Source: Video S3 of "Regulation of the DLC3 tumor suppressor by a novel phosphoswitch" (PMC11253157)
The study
DLC3 is a GTPase-activating protein that switches off Rho GTPases. The authors examine a short stretch rich in basic amino acids, the polybasic region (PBR), and test whether it affects where DLC3 is found in cultured human MCF7 breast cancer cells, including during division.

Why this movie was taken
It belongs to a set of live movies comparing DLC3 variants in dividing cells. These stable MCF7 cells were induced with doxycycline for 24 h to express GFP-DLC3 carrying K725E (GAP-inactive) and lacking the PBR (ΔPBR, labelled "dPBR"). Left panel: GFP-DLC3 K725E ΔPBR alone (green). Right panel: merge of GFP with SPY555-tubulin (red, microtubules; used by the authors to identify the midbody) and SPY650-DNA (blue). Spinning-disk live imaging at 37°C. The printed clock (hh:mm) runs from 00:00 to 02:25 over 30 frames, so about 5 min apart if evenly spaced. Scale bar 10 µm.

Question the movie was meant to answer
Where is this DLC3 variant found in a cell as it divides, and does its distribution change over time relative to the tubulin and DNA signals?

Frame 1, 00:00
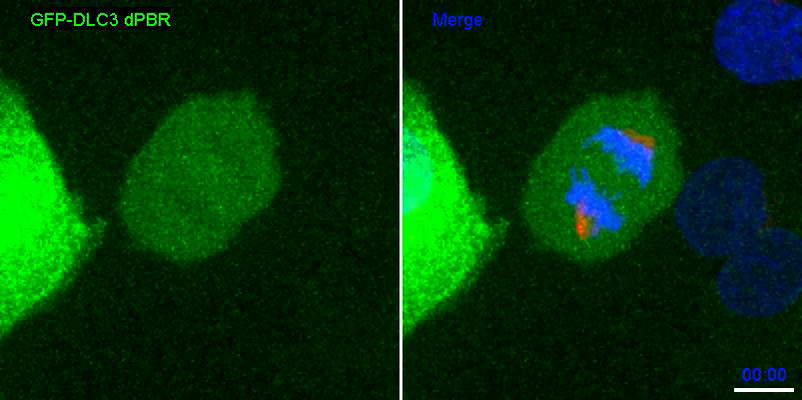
The filmed MCF7 cell is in anaphase. Its sister chromatids have separated into two sets, with arms trailing toward the midzone and spindle-pole tubulin on the outer side of each set. The outline shows no clear cleavage furrow yet, so cytokinesis is just ahead.

In dividing animal cells generally, active RhoA at the equatorial cortex drives an actomyosin ring that pinches the cell, and the midzone microtubules are then compacted into the midbody bridging the daughters. A RhoGAP such as DLC3 could restrain Rho signalling wherever it is recruited, so its location matters. Basic stretches in other proteins often bind acidic membrane lipids such as phosphoinositides, and the PBR may do the same for DLC3. K725E disables GAP activity, so this variant should report targeting with little direct Rho inactivation by the reporter itself.

GFP-DLC3 K725E ΔPBR is now spread fairly evenly through the cell, with no clear enrichment at the cortex, equator, poles or chromosomes. That fits a largely soluble pool, although a faint membrane fraction could be hidden. The interphase neighbour expresses much more, while others show nuclei but almost no GFP, so expression varies between cells. The test is whether this protein gathers at the furrow or midbody as division proceeds.

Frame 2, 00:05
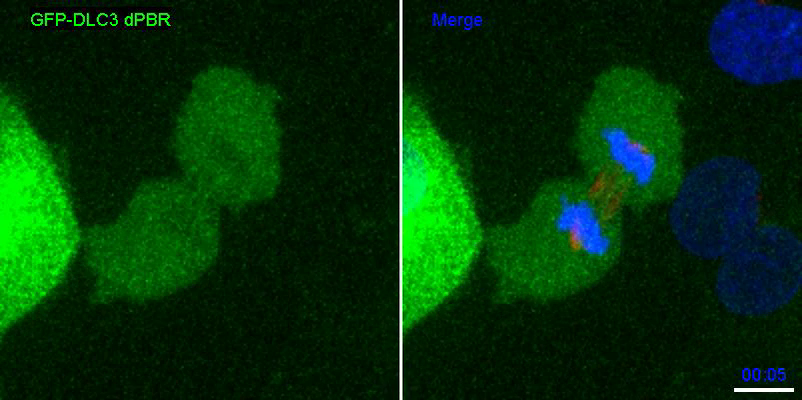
The cell has entered cytokinesis: within five minutes a deep furrow has cut in between the separating chromosomes, giving two lobes joined by a still broad neck. The chromatid sets have moved farther apart, from roughly 10 to 14 µm, consistent with anaphase B spindle elongation, and most trailing arms have been drawn into compact bars. Tubulin now forms several separate bundles across the neck, with weaker signal left at the poles. These are midzone microtubules that the ring has not yet squeezed into a midbody.

Ingression this fast suggests that equatorial RhoA and actomyosin are working, though neither is labelled. It also fits the GAP-inactive reporter not blocking contraction.

GFP-DLC3 K725E ΔPBR simply fills both daughters and the neck, with no visible enrichment at the furrow cortex or along the midzone bundles. So furrowing alone does not concentrate this variant; the midbody remains to be tested. The lower daughter also extends toward the bright neighbour, which could be a passing cortical bulge or the start of re-adhesion.

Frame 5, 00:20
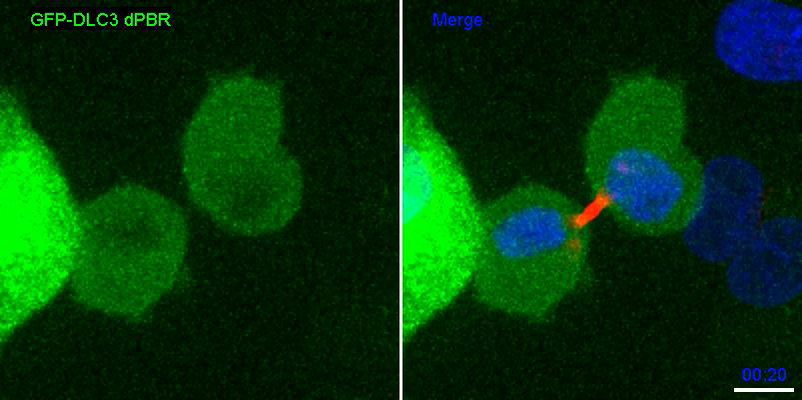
The daughters have finished furrowing and are in telophase, joined by an intercellular bridge. By 00:10 the separate midzone bundles had become one intensely tubulin-rich rod, probably squeezed together by the closing ring and cross-linked by midzone proteins. It then thins slightly but persists, so there is no sign of abscission. Each chromatid bar swells into a rounder, paler nucleus as chromatin decondenses. In the lower daughter the polar tubulin spot, probably the centrosome, ends up beside the bridge as the nucleus turns.

GFP-DLC3 K725E ΔPBR shows no enrichment on the bridge, where the space between daughters is nearly dark. It stays diffuse in the cytoplasm and is becoming weaker over both nuclei, to about three-quarters of the adjoining cytoplasm, probably because re-forming envelopes exclude this large protein. So far, this variant is not captured by the midbody region.

The lower daughter rounded up and resorbed a bleb, so its earlier extension was probably a transient cortical shape change. The upper daughter meets a GFP-poor neighbour, whose nearly round nucleus narrows from about 15 to 11 µm along the line of contact, as if being pressed.

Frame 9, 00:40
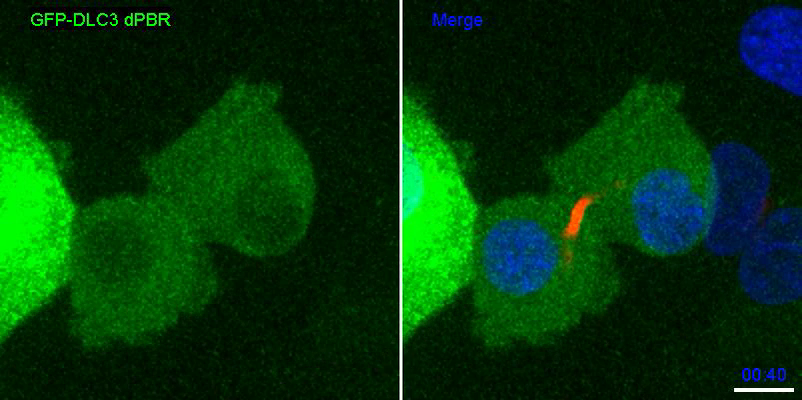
The daughters are now leaving mitotic rounding and spreading while still tethered. From 00:25 they push out ragged protrusions, probably actin-driven lamellipodia as adhesions re-form, and by 00:30 their margins meet around the bridge. Unlike the earlier transient bulge, this spreading is sustained. Their nuclei have enlarged, and their centres have moved from about 21 to 26 µm apart.

The lower nucleus rounds, but the upper one gains a notch on the side facing the GFP-poor neighbour. That neighbour's nucleus narrows further into a bent slab about 10 µm across, so the two cells are probably pressing on each other.

The tubulin rod stays about 7 µm long but turns and bends, probably because the spreading daughters shift its ends. Its continuity gives no sign of abscission. A faint tubulin spot, probably a centrosome, lies between bridge and nucleus in each daughter, with a weak strand linking rod and spot in the upper one.

GFP-DLC3 K725E ΔPBR remains diffuse and weaker over both nuclei. The GFP now surrounding the rod matches the adjoining cytoplasm, so it reflects the daughters closing the gap rather than midbody recruitment. The new protrusive edges show no enrichment either.

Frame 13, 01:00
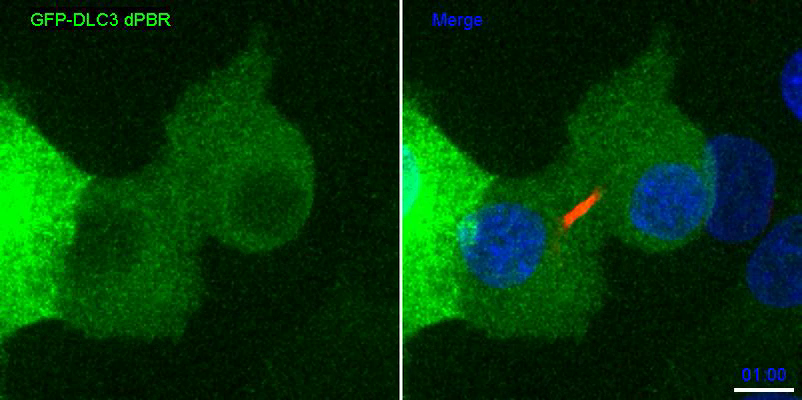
The daughters remain in late cytokinesis, still tethered, while they flatten and draw apart. The upper daughter extends a tapering protrusion away from the bridge, and the lower one keeps a broad margin, so their nuclei move from about 26 to 29 µm apart. The tubulin rod swings toward the line between the nuclei and loses its bend by 01:00. Opposed traction might do this, but the rod does not lengthen. Abscission is still not apparent. The upper centrosome-like spot fades, through microtubule loss or a shift out of focus.

The lower nucleus enlarges and the upper loses its notch, consistent with continued nuclear import and decondensation. The bright neighbour's convex edge becomes concave beside the lower daughter and comes to overlap its nucleus, suggesting renewed spreading and possibly adhesion between them.

GFP-DLC3 K725E ΔPBR remains cytoplasmic and low over the nuclei, with no enrichment along the rod or protrusion. From 00:45 to 00:55 a faint GFP seam marks the boundary where the sister margins meet beside the rod, then weakens by 01:00. Overlapping margins would explain it, though weak contact-site binding is possible. Bright patches at the lower daughter's outer edge are probably neighbour overlap, not relocalisation.

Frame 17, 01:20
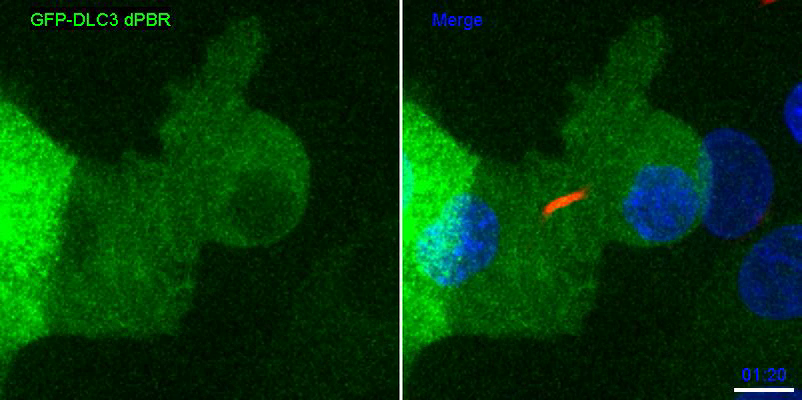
The daughters stay tethered in late cytokinesis while the lower one moves its nucleus away from the bridge. That nucleus travels about 7 µm toward the bright neighbour, mostly by 01:15, widening the distance between nuclei from about 29 to 34 µm, and becomes oval, probably squeezed where the cells overlap. Dynein, actin flow or spreading of the cell could drive this. The neighbour's margin retreats slightly, so the growing overlap comes mainly from the daughter sliding its nucleus under or over it.

The tubulin rod keeps nearly the same length, turns further toward the line between the nuclei and bends slightly again. Nuclear movement is therefore not simply stretching the bridge. The faint tubulin tail toward the lower daughter has mostly faded, but the rod is unbroken, giving no sign of abscission.

GFP-DLC3 K725E ΔPBR remains cytoplasmic without rod enrichment. GFP over the lower nucleus ends at the neighbour's edge, supporting overlap rather than nuclear entry; faint thread-like signal near this daughter's free margin may be membrane folds.

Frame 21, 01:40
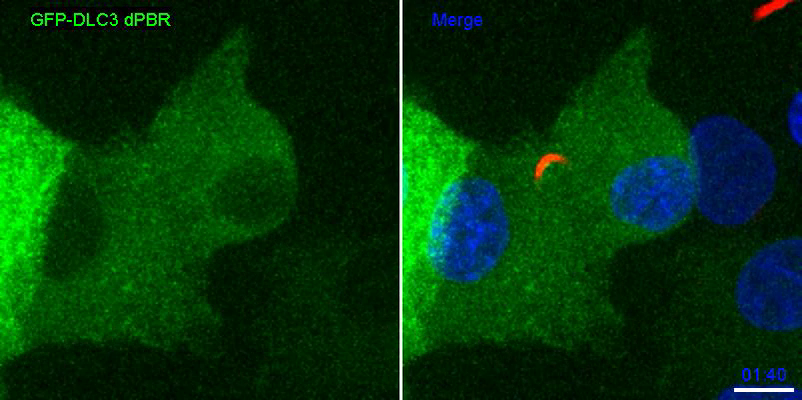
The daughters remain linked in late cytokinesis, but their bridge appears to have gone slack. The tubulin rod buckles progressively from a shallow bend into a hooked arc and shifts about 7 µm toward the cells' free margin beside the upper daughter's protrusion. Its ends come closer together, partly because its visible length also falls, from about 7.5 to 6 µm by 01:35. The distance between nuclei falls from about 34 to 32 µm, so the earlier separation has partly reversed. Compression or cortical flow probably bends the rod, and its ends may be losing microtubules or tilting out of focus. It is still continuous, but abscission at one side could also release tension, and tubulin alone cannot exclude that.

The upper daughter broadens the base of its protrusion into a triangular sheet, consistent with continued spreading. The lower nucleus enlarges and shifts slightly away from the bright neighbour, whose margin pulls back beside it. The uncovered nucleus appears as a GFP-poor shadow, confirming overlap rather than nuclear entry.

GFP-DLC3 K725E ΔPBR stays diffusely cytoplasmic and does not gather on the buckled rod. The thread-like signal seen earlier does not persist, so it was not stable targeting.

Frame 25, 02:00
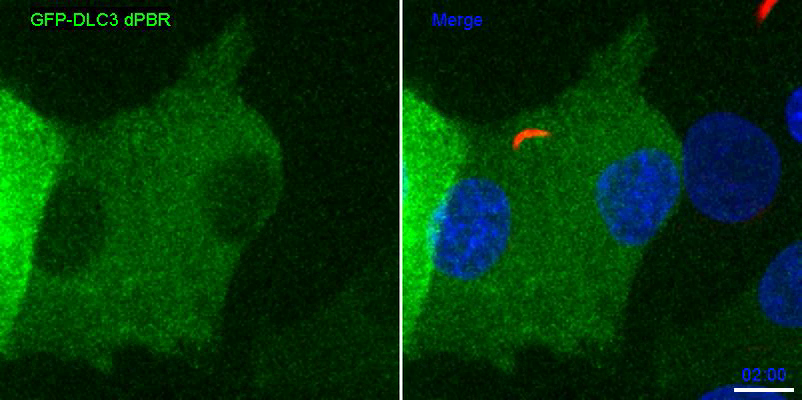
The daughters are still linked by a tubulin-rich rod, but they are drawing back together while spreading side by side with no clear boundary visible between them. The distance between their nuclei falls further, from about 32 to 29 µm, mostly because the upper nucleus moves inward and its long axis turns upright. Their cytoplasm fills in the notches on both sides of the bridge region. The upper daughter's protrusion narrows to a ragged strip, suggesting partial retraction.

The tubulin rod drifts about 5 µm farther toward the free margin and opens from a hook into a shallower arc. Because it relaxes while the nuclei approach, nuclear spacing does not set its bend; local cortical flow or membrane movement probably does. It remains unbroken, though cutting beside the rod would not show.

Next to the upper daughter, the GFP-poor neighbour's flattened nucleus widens from about 15 to 17 µm and rounds up as the daughter's edge and nucleus withdraw. It had narrowed when this daughter arrived, so the two cells had probably been pressing on each other.

GFP-DLC3 K725E ΔPBR stays diffuse and nucleus-poor, without rod enrichment, even two hours after anaphase.

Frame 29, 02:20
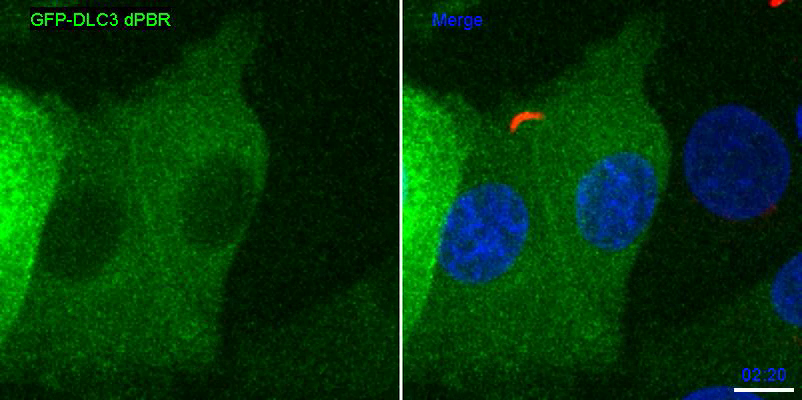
The daughters keep drawing together without visible abscission, and a boundary between them becomes apparent again. The distance between their nuclei falls from about 29 to 23 µm, mostly by 02:15. The upper nucleus moves farthest while its cell's outer edge pulls about 2 to 3 µm clear of the GFP-poor neighbour's nucleus, which rounds further, strengthening the idea that it was being pressed. The lower nucleus slides out from the bright neighbour's overlap. Cortical contraction or a new contact between sisters could drive this convergence.

The tubulin rod drifts about 3 µm toward the free margin, briefly straightens and bends again, still unbroken.

By 02:20 a faint GFP seam runs between the nuclei from near the rod, with dimmer cytoplasm on the lower daughter's side. It lies where the sister margins should meet, as the brief seam at 00:45 to 00:55 did. Overlap explains it without membrane targeting. Vertebrate DLC3 is known at adherens junctions (PMC5854602), so weak junctional GFP-DLC3 K725E ΔPBR cannot be excluded. Otherwise the protein stays diffuse, nucleus-poor and unenriched on the rod.

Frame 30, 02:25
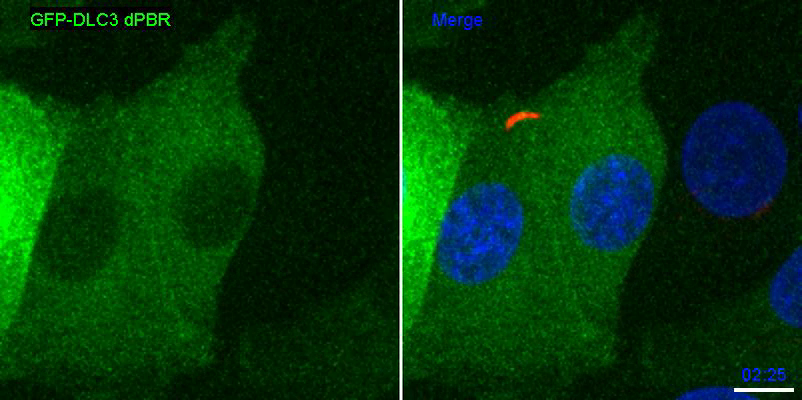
The daughters pause rather than draw closer: their nuclei stay about 23 µm apart, with only a small shared shift of nuclei, rod and the GFP-poor neighbour, mostly movement of the whole field. The tubulin rod keeps its shallow arc near the free margin and remains unbroken, although it is now thinner and shorter than early in cytokinesis, about 6 rather than 8 µm. The midbody-associated bundle has therefore survived almost two and a half hours after anaphase, though tubulin alone cannot show whether the membrane beside it has been cut.

The GFP seam between the sisters persists in the half farther from the rod and fades nearer to it, and the lower daughter's cytoplasm stays dimmer near the rod. A line that lasts between frames fits a real cell boundary, but overlapping margins remain as likely as weak junctional binding.

GFP-DLC3 K725E ΔPBR ends diffuse in the cytoplasm. Nuclear exclusion is its one lasting change; it never visibly gathered at furrow or midbody. In the companion movie, PBR-containing K725E does gather at the bridge and strongly lines the sister boundary, so the PBR is probably needed for that recruitment.

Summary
At 00:00 the cell is in anaphase. Within five minutes it cuts a deep furrow between the separating chromatid sets, a step generally driven by equatorial RhoA and actomyosin, though neither is labelled here. Midzone microtubules merge into one tubulin-rich rod by 00:10, and by 00:20 an intercellular bridge joins the daughters as their chromatin decondenses. From 00:25 the daughters leave mitotic rounding and spread, closing the gap around the bridge by 00:30. Their nuclei separate to about 34 µm at 01:20, then reconverge to 23 µm by 02:15–02:25. Meanwhile the rod thins, buckles, shortens from about 8 to 6 µm and moves to the cells' free margin. It stays unbroken, though tubulin cannot show whether the membrane beside it has been cut. GFP-DLC3 K725E ΔPBR is nearly even in anaphase and dims over the nuclei as they re-form, probably because their envelopes exclude it. It otherwise stays diffuse in the cytoplasm, as expected of a mostly soluble protein, apart from a faint seam between the sisters at 00:45–00:55 and 02:20–02:25. Division proceeds through furrowing with this GAP-inactive reporter present.

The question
GFP-DLC3 K725E ΔPBR stays diffuse in the cytoplasm and does not visibly accumulate at the furrow (00:05), the midbody rod (00:10–02:25) or the new cell edges. Relative to DNA, it becomes nucleus-poor between about 00:15 and 00:30 and deepens slowly to roughly 0.6 of cytoplasm; relative to tubulin, it does not change. The 00:20 frame is strongest, because the exposed bridge is nearly GFP-dark; 01:20, 02:00 and 02:25 show no enrichment along the rod. The companion movie of PBR-containing K725E is the contrast: there GFP forms a bright spot on the bridge at about 00:40–00:50 on its clock and then strongly lines the sister boundary. The comparison supports a role for the PBR in that recruitment, though it rests on one cell each. The faint seam here could be overlapping margins or weak residual binding, and weak midbody binding could hide in the noise.

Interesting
1. The tubulin rod outlasts furrowing by over two hours, buckling (01:40) and drifting to the margin. It could be a late, uncut bridge or a midbody remnant; microtubule and membrane cuts are separate events in HeLa cells (PMC10908825). A rod also bends, reaches the margin and lasts about two hours in the K725E movie, so its persistence is not peculiar to ΔPBR. Membrane dye, ESCRT-III imaging or photobleaching GFP in one daughter would tell its state, with uninduced cells testing whether any reporter matters.

2. The GFP-poor neighbour's nucleus is nearly round at 00:05, narrows from about 15 to 10 µm as the upper daughter meets and spreads against it (00:15–00:50), and is round again by 02:00–02:20 as that daughter withdraws. Both halves match contact, so a spreading daughter probably deforms adjacent nuclei; rotation or the neighbour's own spreading could contribute. Z-stacks with membrane and lamin markers, plus contractility inhibition, would test it.

3. A faint GFP seam between the sisters appears at 00:45–00:55 and again at 02:20–02:25, about 20–30% above the cytoplasm beside it, whereas K725E with the PBR lines the same boundary far more brightly (about 40–70%). Either ΔPBR keeps slight junctional affinity or overlapping margins add signal. The seam is real; its cause is a guess. A soluble GFP control and a junction marker in z-stacks would decide.

